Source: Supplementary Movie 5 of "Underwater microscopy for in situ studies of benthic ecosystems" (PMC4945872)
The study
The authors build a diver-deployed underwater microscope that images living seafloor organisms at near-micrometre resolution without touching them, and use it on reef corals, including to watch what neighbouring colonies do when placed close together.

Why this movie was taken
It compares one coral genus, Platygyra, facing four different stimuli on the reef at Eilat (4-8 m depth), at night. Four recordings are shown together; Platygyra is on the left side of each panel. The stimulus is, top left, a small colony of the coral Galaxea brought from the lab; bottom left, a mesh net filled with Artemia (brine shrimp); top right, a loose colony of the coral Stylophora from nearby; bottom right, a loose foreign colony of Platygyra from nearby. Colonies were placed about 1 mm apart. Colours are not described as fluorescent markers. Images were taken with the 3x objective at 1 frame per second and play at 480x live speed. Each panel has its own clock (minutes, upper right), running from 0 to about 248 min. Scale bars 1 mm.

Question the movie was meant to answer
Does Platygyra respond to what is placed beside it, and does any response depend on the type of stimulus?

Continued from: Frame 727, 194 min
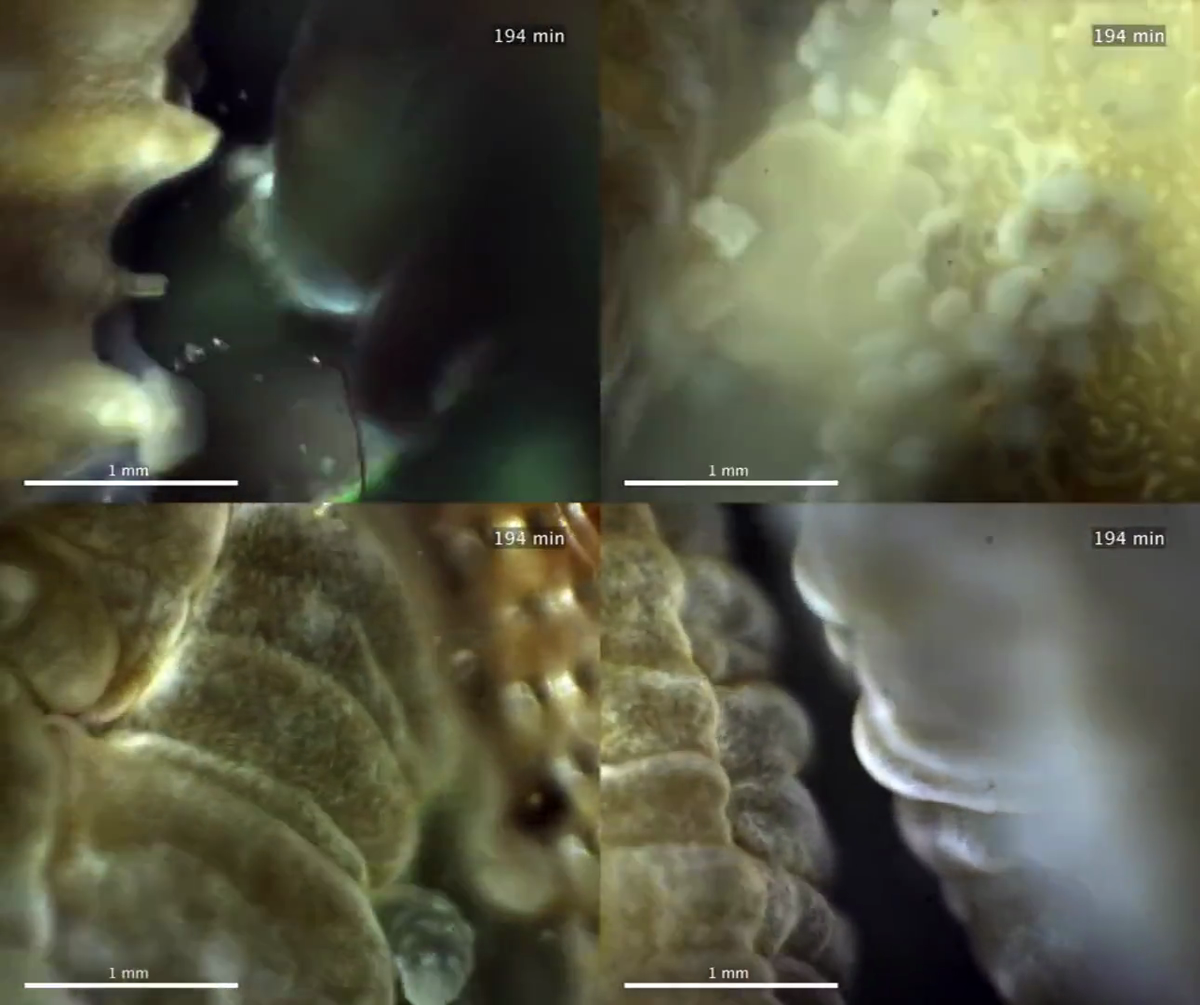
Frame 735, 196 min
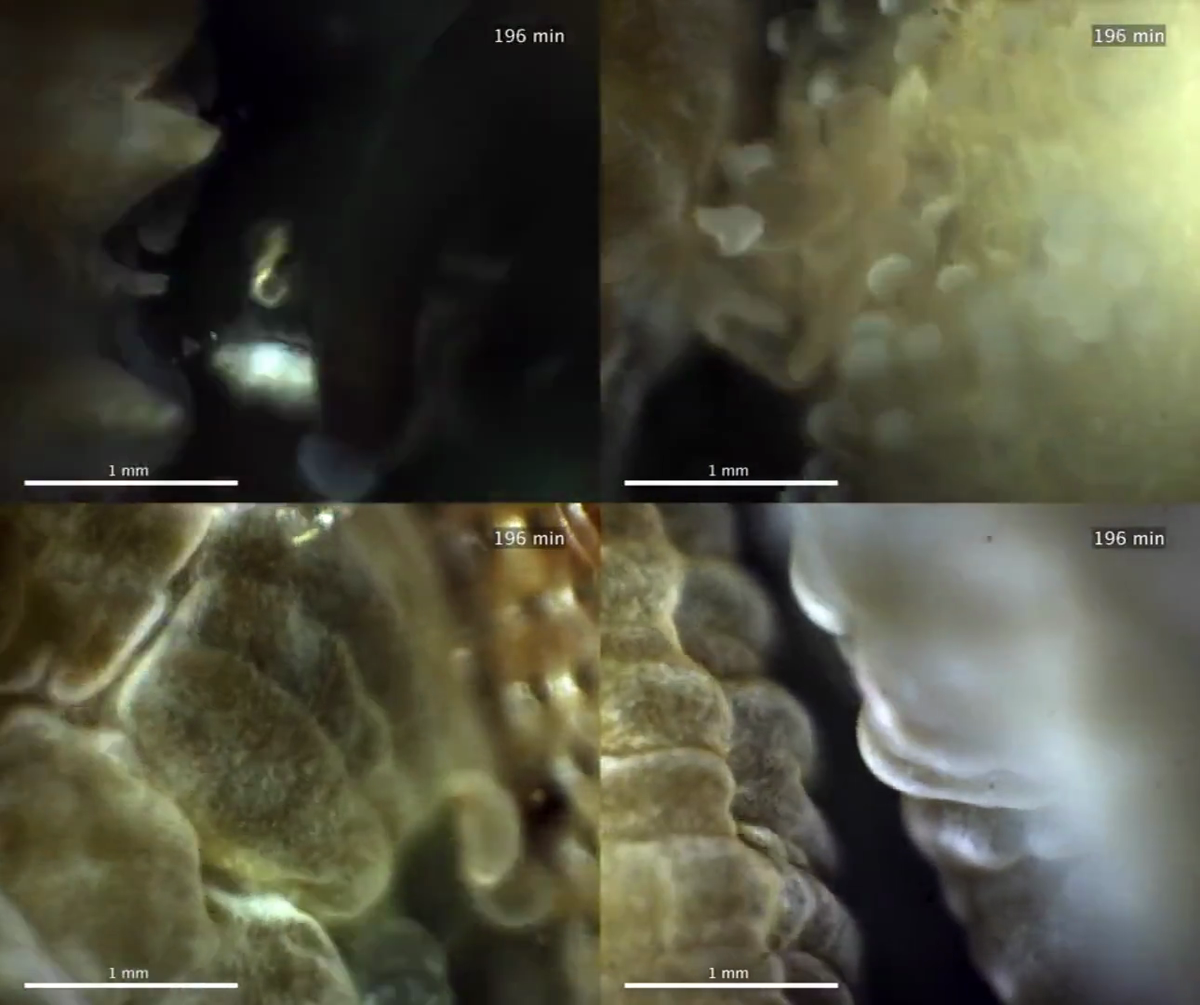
Platygyra keeps its digestive tissue on Stylophora. As the haze thins, the mass resolves into folded, ribbon-like loops, continuous with tissue on Platygyra's side, and a finger-like loop spreads along its lower edge by 196 minutes. This strengthens the reading of everted mesenterial filaments. Few of Stylophora's tentacles show beside them, perhaps contracted or covered; tissue damage is not visible.

Beside the Artemia, Platygyra's lower rear lobe draws back sharply within about a minute, probably by muscle contraction, while the speckled fold stays expanded. A pale cord then curls against the mesh and lengthens into a hook by 196 minutes, starting another bout; its base remains unclear.

Galaxea's pale-tipped tentacles sweep the gap, one nearly reaching Platygyra's upper projection at 194 minutes. In other corals such tips are packed with stinging cells. Platygyra stays deflated, and a small translucent stub, perhaps a tentacle, emerges beneath that projection without crossing. The bright hairpin in the gap is too brief to assign. The paired Platygyra colonies barely change.

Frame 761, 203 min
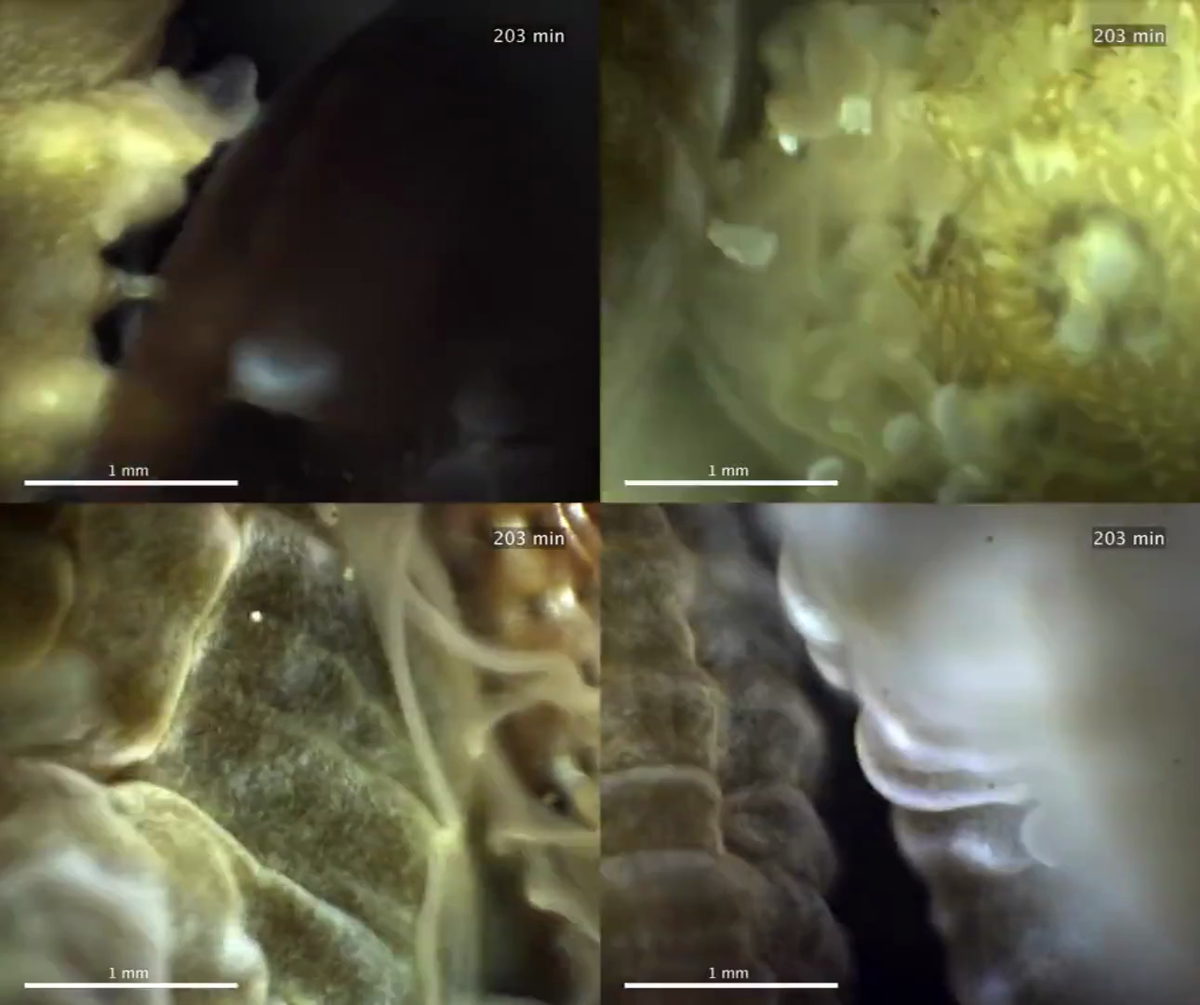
Platygyra is now deploying what looks like mesenterial tissue at full stretch over the Artemia. The hooked cord opens by 199 minutes into a broad loop framing a clear sheet, so it was probably the thick edge of a membrane. A second, pear-shaped pouch descends beside it, then stretches into a web of cords anchored along the mesh by 203. Filament-edged mesenteries explain this best, though body wall remains possible and the base is hidden. The speckled fold spreads toward the prey, probably by reinflation.

On Stylophora, the folded mass persists and translucent folds broaden along the gap. Beside it, Stylophora bares grainy tissue from about 200 minutes, and one polyp's tentacles bunch tightly, suggesting contraction. A small dark patch there could be a lesion or a polyp opening; damage is unproven.

Facing Galaxea, Platygyra stays deflated but begins a new extension: pale bodies emerge above its upper projection at 198 minutes, one coiling at 199, then lengthening and becoming translucent by 203. The coil makes mesenterial filaments likelier than tentacles. Galaxea's thick tentacles meanwhile crowd the gap, and one overlaps the lower projection by 203. The paired Platygyra colonies still do not attack.

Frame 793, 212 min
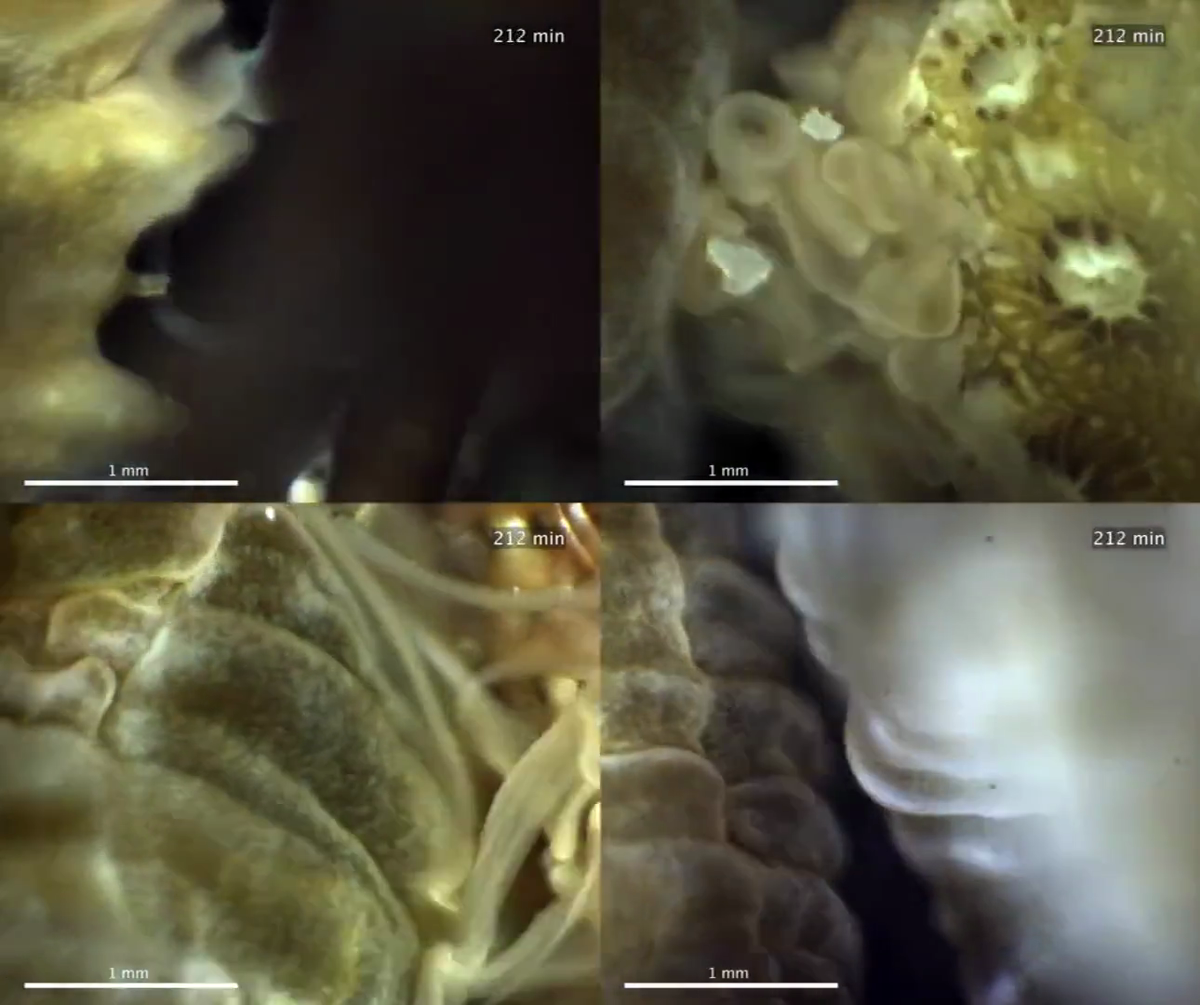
Platygyra's attack on Stylophora intensifies, and Stylophora pulls its polyps in. The folded mass sharpens into thick coils and a closed loop by 208 to 212 minutes, still pressed on Stylophora's margin, as expected of everted mesenterial filaments. Stylophora's bunched tentacles shrink from 204 to 208, leaving star-shaped cups with radiating spokes, probably skeletal septa under thin tissue. Polyps beyond the filaments have also withdrawn, so the contraction may be spreading through the colony; the pale centres do not prove digestion.

Platygyra also engages Galaxea directly. Thick-rimmed, clear-centred loops, probably filament-edged mesenteries, swell out from 204 to 208; one extension meets a pale Galaxea tentacle tip at 208, and the tip then stays stuck to Platygyra's folds through 212. Catch tentacles of one Galaxea species carry mostly adhesive spirocysts at their tips (PMC7430897), which could hold it there. A band from the notch spans most of the gap from 204, hidden only where tentacles pass; it may be filament or mucus.

At the Artemia, a thick-rimmed pouch extends back over Platygyra's fold at 207, curls at 208 and is gone by 210, leaving broad straps on the mesh. The paired Platygyra colonies remain unengaged.

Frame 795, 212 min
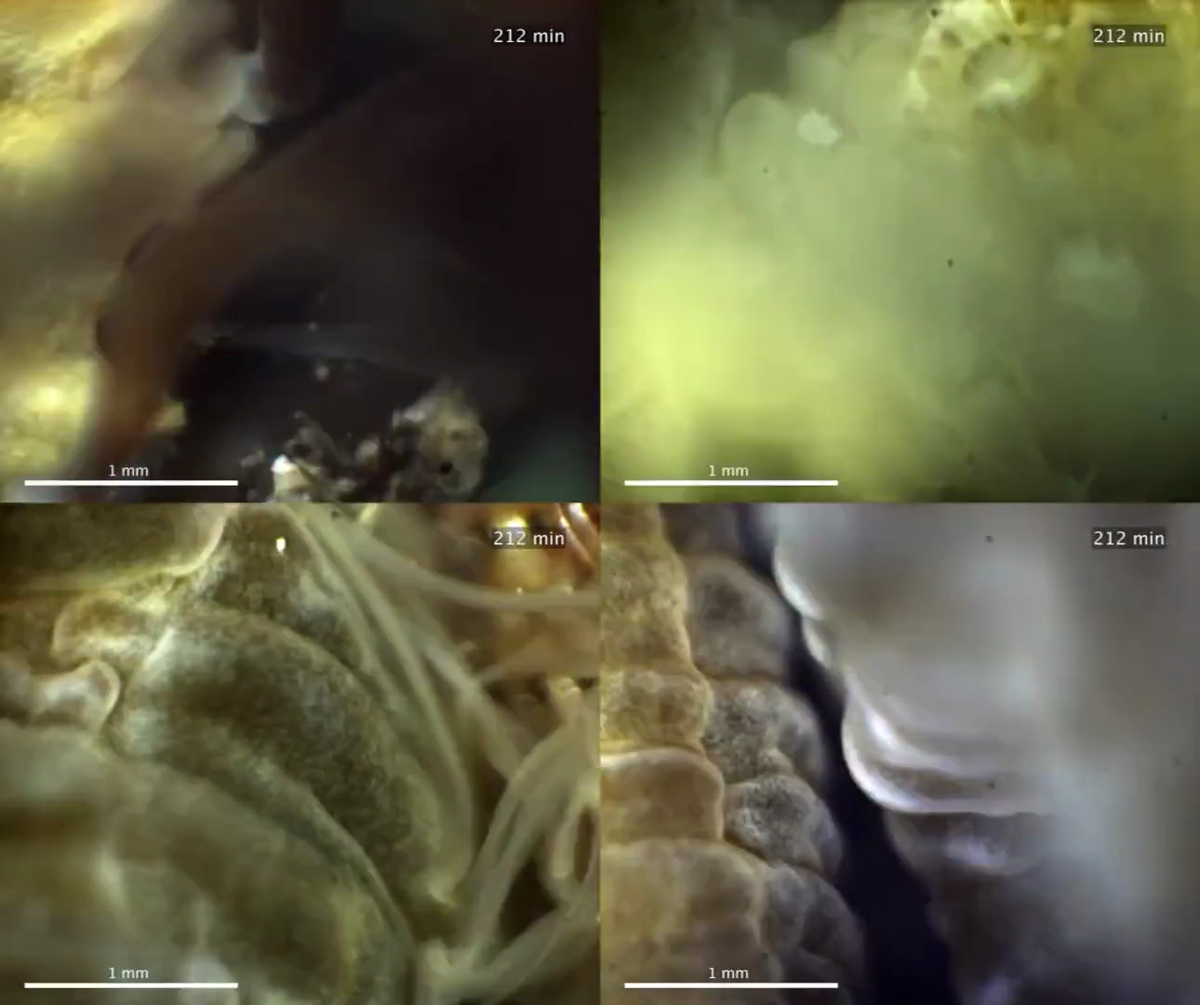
Galaxea now brings a broad, dark band, probably one of its tentacles, across the gap in under a minute. It lies along Platygyra's lower margin and covers the notch with the skeletal tooth. Contact would let it deliver stinging cells, but the band is out of focus and may only pass above. The first tentacle tip still appears joined to Platygyra's folds above it, and the band from the notch still runs toward Galaxea. I see no recoil or new extension, although the dark tentacle hides much of the edge where either would show. Particle clumps reappear near Galaxea, probably held in mucus.

A dense haze suddenly veils the attack on Stylophora. The rounded loop and the pale fragment beside it can still be faintly seen in place, so the filaments have probably not withdrawn. Drifting mucus or tissue near the lens could cause the veil; its speed says nothing about digestion.

Beside the Artemia, Platygyra holds its fold expanded while the straps on the mesh shift slightly. The paired Platygyra colonies keep their gap, without attack.

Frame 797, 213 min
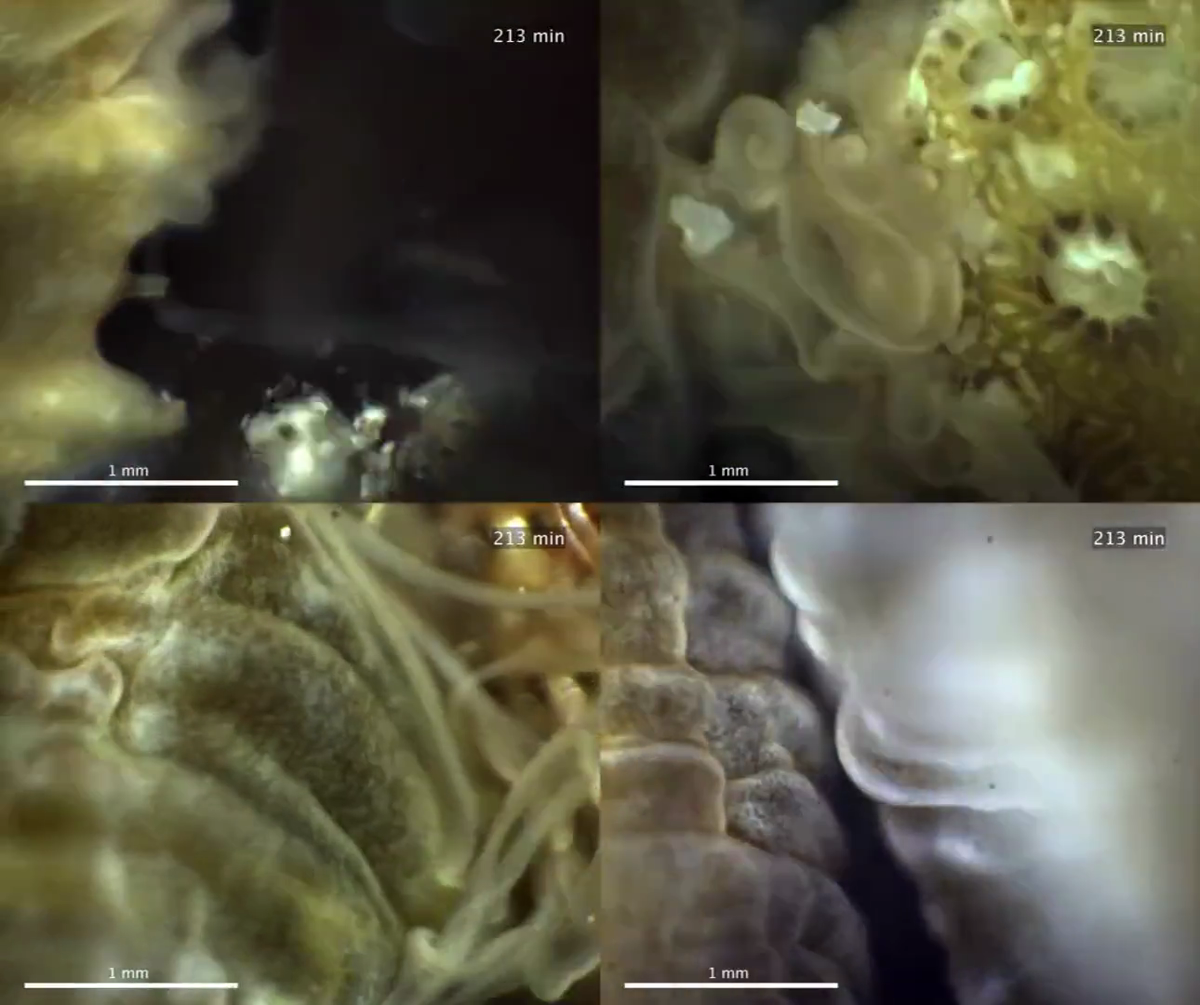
Platygyra keeps its attack on Stylophora in place through the brief haze, so the veil was passing material and not a withdrawal. As it clears, a thick-rimmed loop and a tight coil lie where they were before, pressed to Stylophora's margin. Clear sheets join them toward Platygyra, with a rounded loop hanging below. A cord bordering a membrane fits a mesentery carrying its filament, and holding it there would keep stinging and enzyme-secreting cells on the neighbour. Stylophora's polyps stay contracted, their pale centres ringed by dark recesses. The grains between them may be skeletal spines under thin tissue; tissue loss is not demonstrable.

Galaxea's dark tentacle has left the notch within about a minute. Platygyra's tooth reappears little changed, folded filament-like tissue still lies against Galaxea above it, and the band still crosses much of the gap. This pass therefore provoked no obvious recoil, and it broke neither connection.

At the Artemia, the straps remain and the lowest swells slightly. The paired Platygyra colonies barely change, without engagement.

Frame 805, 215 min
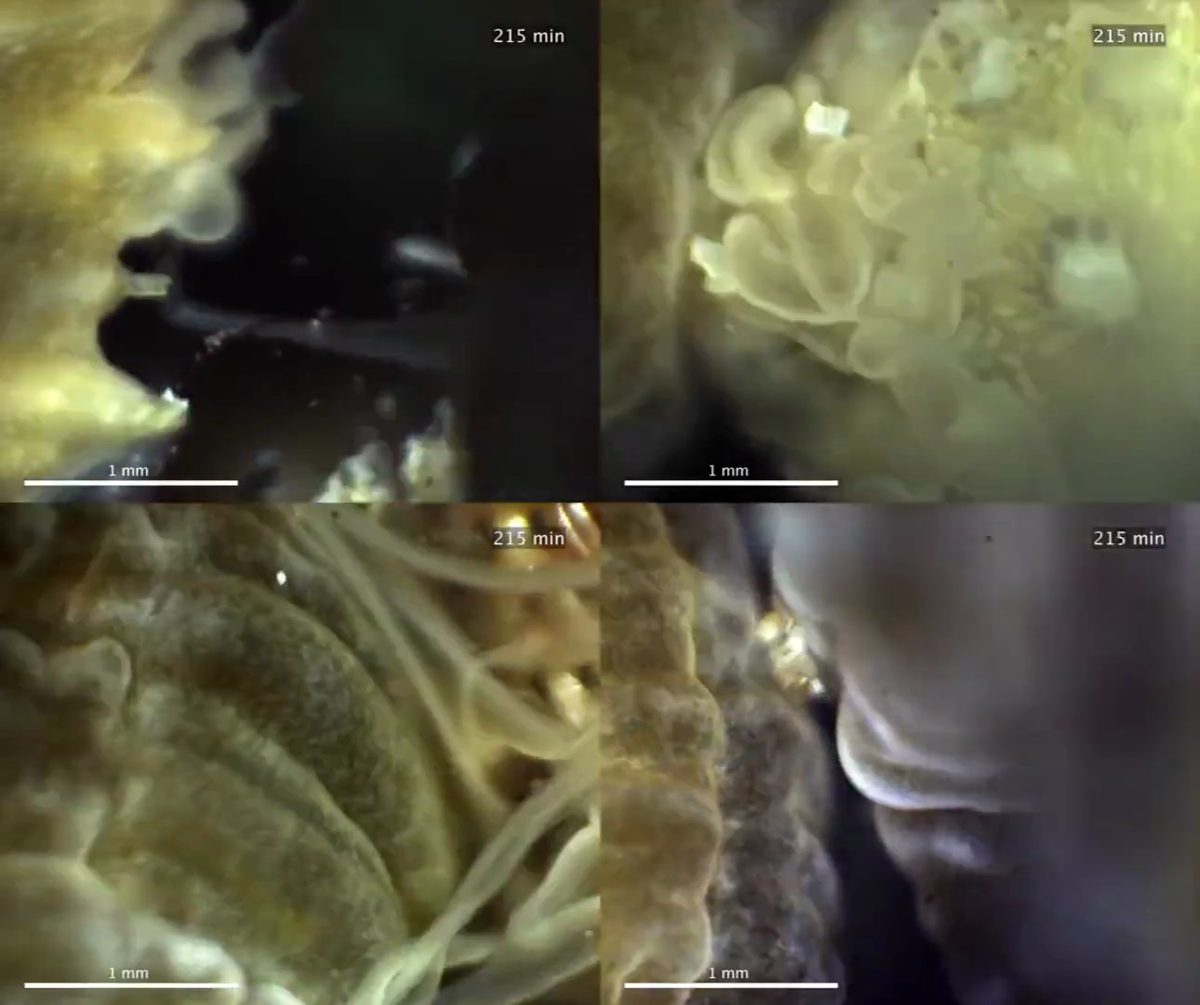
Platygyra is rearranging its digestive tissue on Stylophora, not withdrawing it. The broad, thick-rimmed loop folds up as haze passes, and by 215 minutes smaller loops fill the mass while the tight coil opens into a C-shaped cord nearer Platygyra. Such quick bending fits muscular mesenteries shifting their filaments across the neighbour. Renewed haze hides Stylophora's response.

At the Artemia, a strap curls into a ring with a blunt end at 214 minutes, then straightens within a minute. The speckled fold stays expanded while the upper rear lobe draws back.

Facing Galaxea, Platygyra lowers rounded translucent lobes, perhaps the start of another filament. Its folds above still hold a bluish cap of Galaxea tissue, so the adhesion has lasted since 209 minutes. A band about 0.1 mm thick persists from the notch across much of the gap; its attached grains suggest mucus, though its thickness and persistence fit stretched tissue.

Platygyra facing the foreign colony flattens its swollen lobes into long ridges by 214 minutes, probably by partial contraction. A particle clump lodges between the two at that time, so touch could contribute, but local Platygyra colonies still show no filaments or attack.

